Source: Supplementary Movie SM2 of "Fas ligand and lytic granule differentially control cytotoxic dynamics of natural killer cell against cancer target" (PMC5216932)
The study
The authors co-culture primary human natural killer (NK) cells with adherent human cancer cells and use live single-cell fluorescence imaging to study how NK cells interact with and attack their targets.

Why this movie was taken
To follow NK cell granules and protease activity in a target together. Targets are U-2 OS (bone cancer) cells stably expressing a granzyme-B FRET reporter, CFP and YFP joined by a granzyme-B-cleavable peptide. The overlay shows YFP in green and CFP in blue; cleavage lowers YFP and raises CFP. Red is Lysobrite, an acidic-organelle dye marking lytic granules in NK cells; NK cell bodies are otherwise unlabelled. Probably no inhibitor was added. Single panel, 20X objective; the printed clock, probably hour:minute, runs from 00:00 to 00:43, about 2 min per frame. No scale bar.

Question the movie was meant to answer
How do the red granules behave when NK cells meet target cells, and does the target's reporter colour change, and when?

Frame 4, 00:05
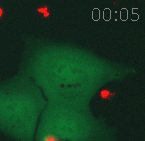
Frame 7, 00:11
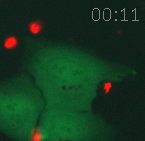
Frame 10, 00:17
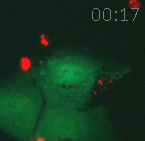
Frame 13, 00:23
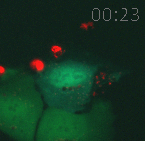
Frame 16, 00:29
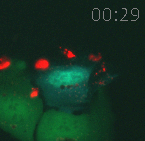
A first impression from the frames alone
Granules separate and line the target's margin as killing starts, instead of staying massed at the contact. Frames: the attacker's granules form one cluster at 00:11, separate by 00:13 and line the target's edge by 00:15, while its summed Lysobrite falls to about a quarter between 00:09 and 00:19. The CFP/YFP ratio first rises over the same frames. Established: targeted killing usually involves granule convergence on the microtubule-organising centre, and a single kill usually uses only 5 to 10% of granules [PMC9088006]. Inference: this hit may have been delivered from granules spread along a broad contact, or massive release may have broken up the cluster. The scattering could also follow the kill signal, or reflect dye or acidity loss without exocytosis. Massed granules touching other targets gave no shift.

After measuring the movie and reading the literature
Killer-cell granules scatter as the target is hit
In the one granzyme-reporter attack filmed, a natural killer cell's single clump of killing granules breaks into scattered dots and loses about three quarters of its dye signal while the cancer cell's reporter starts to change, the same sequence the authors describe and show for this very cell.

The central cause is untested: no file has a fusion reporter, an NK membrane label or sampling faster than two minutes. What can be checked is the visible sequence, in one attack.

That sequence is real. The attacking NK cell enters the bay beside the target with its granules in one clump. At 00:11 the clump lies beside the target and a dark notch indents it. From 00:13 the clump breaks up, and by 00:19 it is about six dots. Its radius of gyration goes from 3.2 to 7.6 px and its summed Lysobrite falls to 27% of the 00:09 value. Two other NK cells by the same target keep their signal, so this is not bleaching, and saturation would hide the loss, not create it. The target's CFP/YFP, divided by bystanders, is about 10% up at 00:13 in three of four zones and 58-82% up at 00:19. Scatter, dye loss and cleavage therefore overlap within the sampling limit.

Several measurements go against the first reader's wording. The granules form a band along the margin in only two frames, and never sit closer to the target than the clump did. They were massed at the contact at 00:11, and three quarters of the signal was still in one spot at 00:13. Release from a converged cluster between frames is not excluded.

The other movies mostly, not fully, fit an ordinary lytic attack. In the EGTA movie the arrowed NK cell held its target about 50 minutes with granules clumped, signal kept and reporter flat. A second contact there, a merged pair of NK cells, did spread and dim in the last frames with no reporter change. One cell seems to leave, so the case is ambiguous, but the control is one of two contacts. In the caspase-8 movie one NK cell at the target's tip lost about half its signal just before rounding, though that reporter had been rising long before and the cell had been spread earlier.

The paper already reports the finding. Its text says granules move to the NK front, disperse at the synapse and then release granzyme B, each step taking about two minutes, and that EGTA abolishes dispersion. Figure 3D shows this cell, arrowed. Figures 1, 2 and 4 and the supplement add no granule measurement.

What remains is the size of the dye loss in one cell, larger than the 5-10% of granules a review quotes per kill; an acidity dye cannot say whether that is release. Confirmed, ordinary, already reported: scored low.

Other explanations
NK-cell injury or loss of granule acidity without release, about 12%. For: dots stay dim and scattered for at least 24 min. Against: not seen in the arrowed EGTA contact, though EGTA could block calcium-driven injury as well. No pH-independent label exists, so it is untested.
Flattening, spreading or leaving focus, about 10%. For: single-plane imaging; the merged EGTA pair spreads without a reporter change. Against: flattening alone should conserve or unclip the summed signal, not cut it to 27%; individual dots stay sharp.
Scatter caused by the kill signal, about 3%. Both start in the same 2 min frame, so order is unresolved.
Bleaching, display scaling or splice: rejected. Neighbouring NK cells keep their signal, bystander ratios are flat; clock brightness drifts and there is a small blue offset at f6, both removed by bystander normalisation.

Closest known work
PMC5216932 (source; opened, most text read): nearest known; same cell, same sequence, same stated calcium dependence. Left as new: only the size and persistence of the dye loss in one cell, and the unremarked EGTA pair that spreads.
PMC9088006 (opened at matching passages): about 10-20 granules, 5-10% of the total, are released in cytotoxicity and 2-4 suffice. The dye loss here is far larger, but dye loss is not a granule count.
PMC11844255 (opened at matching passages): NK-line cells lacking GCC2 fail to converge granules and kill bystanders. Here a clump at the contact breaks up and two bystander regions stay unchanged.
PMC3172191 and PMC2791175 (abstract openings only): granules or centrosome polarise to the synapse for secretion; post-contact scatter not mentioned there.

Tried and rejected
Near-to-far delay in the reporter: none at 2 min. Dots closer to the margin than the clump: no. Absence of scatter in every EGTA contact: failed in the merged pair. Red puncta in the target rise from about 11 (f6) to 26-35 (f10-16), bystander 9-15; target vesicles or transferred dye, not pursued. A population distribution of granule spread was contaminated by merged cells and not used.

